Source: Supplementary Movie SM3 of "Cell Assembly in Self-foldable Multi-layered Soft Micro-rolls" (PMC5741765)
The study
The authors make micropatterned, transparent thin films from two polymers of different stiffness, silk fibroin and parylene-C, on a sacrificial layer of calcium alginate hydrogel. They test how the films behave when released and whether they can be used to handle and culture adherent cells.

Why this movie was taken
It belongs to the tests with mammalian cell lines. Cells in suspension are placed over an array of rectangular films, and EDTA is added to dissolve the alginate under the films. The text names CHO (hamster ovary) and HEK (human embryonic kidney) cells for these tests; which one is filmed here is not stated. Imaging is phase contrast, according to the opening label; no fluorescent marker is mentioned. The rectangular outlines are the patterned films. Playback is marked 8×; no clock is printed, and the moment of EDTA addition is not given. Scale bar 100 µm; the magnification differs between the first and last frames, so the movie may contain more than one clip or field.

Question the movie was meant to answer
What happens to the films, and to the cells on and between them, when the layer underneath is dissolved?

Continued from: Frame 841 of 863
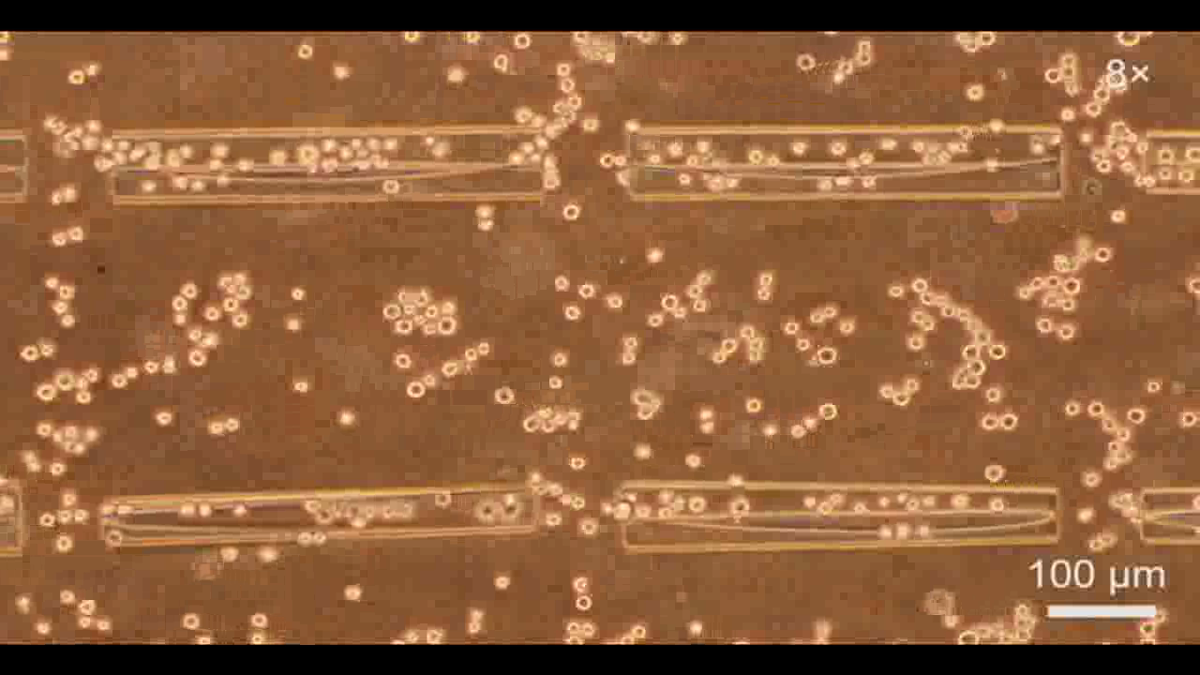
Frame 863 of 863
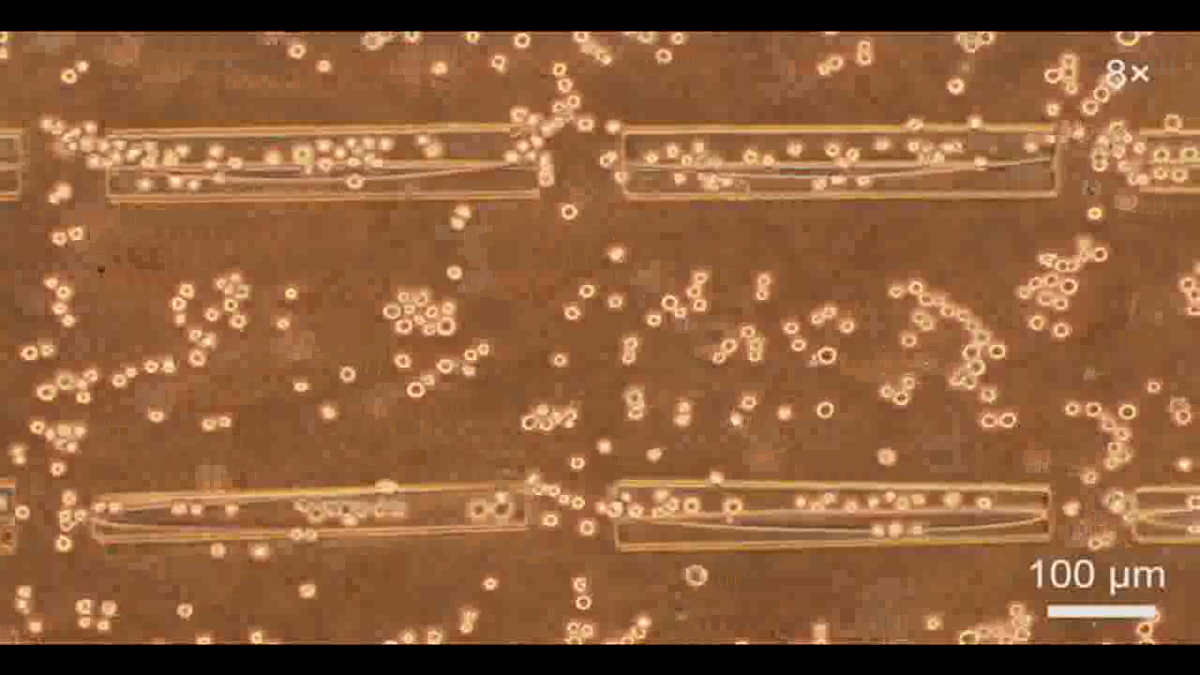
The folded films are now loose carriers that take most of their cells with them. Their widths no longer change, so the bilayer stress is largely spent, yet all four slide about 5–10 µm along their length past the stationary dark speck. Little alginate can still anchor them.

In the lower rolls, the rows of cells travel with the film at unchanged spacing. Nearby free cells mostly drift farther in the same direction or stay put on the bottom, so this shared motion is the best sign yet of capture. It is not universal: one cell within the upper left roll's outline slides about 30 µm while its film moves about 5 µm, so it probably lies on top.

In the gap, a round cell drifts roughly 140 µm, brushes a stationary cell and carries on. Contact alone does not always stop drifting cells, as my last note implied; clusters that stay put probably have some surface attachment. Cells remain unspread, and their viability cannot be judged.

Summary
Calcium-crosslinked alginate holds silk fibroin–parylene-C films flat and stores their bending stress. EDTA should remove the calcium, so the gel dissolves and the films curl around cells resting on them. No clock is printed, so times are given as frames.

In the first clip, round cells lie on films and gaps alike. Mixing plumes, probably EDTA, appear around frames 91–103 and shift loosely held cells. The films stay essentially flat to 207. Most have rolled by 315, generally from left to right, with width falling from about 130 to 45 µm. A late central film closes by 423, and the array then rests.

A separate, closer field starts by 469. Cells sink onto anchored films, are jolted by brief flows (515, 523, 561) and then drift (from about 590). Contours inside the film borders (655) suggest gel loss from the edges inward. By 733 the long edges fold and push cells inward. Folding nears completion by 841, and the loosened films then slide with rows of cells. Cells stay round throughout, and their gathering looks passive.

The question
The movie answers clearly for the films and partly for the cells. Films fold around their long axes into narrow rolls (207–315, 325–423, 655–733) and keep that shape. They end up loose enough to slide (841–863), as expected if the gel beneath is gone. EDTA and alginate are not visible here. In the study's labelled films (Supplementary Movie SM1), the alginate lies only under each film; much of its signal is still there as the edges start to curl, and the unrolled footprint is nearly empty once the rolls have closed.

Cells on the films are gathered by the advancing edges (655–733), and rows then travel with the lower rolls (841–863), the best evidence of capture in this movie. Optical sections of other rolls (Supplementary Movie SM4) show round cells between the roll walls, and some outside, so enclosure does occur in this system. Some cells leave before release, and at least one probably lies on top. Gap cells remain outside, either drifting or holding position. Focus cannot prove enclosure for the rolls filmed here, and viability and later growth are not tested.

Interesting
1. Some gap clusters hold while neighbours drift (607–863). Contact with the surface or between cells may survive probable calcium chelation, or local flow may be weaker. Uneven holding is clear; its cause is uncertain. Apply calibrated flow with EDTA, with and without integrin or cadherin blocking, and track beads alongside cells.

2. At the end, the upper left roll's outline contains more cells than the lower rolls. Cell load may depend on how many cells settle and drift away before release, which would affect later cell–cell contact and growth. The difference is clear, but how many are truly enclosed is not. Film settling and rolling, then section the same rolls as in SM4 to count enclosed cells, while varying the settling time.

3. Cells remain round, even within rolls. They may have had too little time to attach, or EDTA may block integrin binding. The shape is clear; both explanations are guesses. Restore calcium and magnesium after rolling, then follow spreading, viability and actin over hours, with and without adhesive coating.

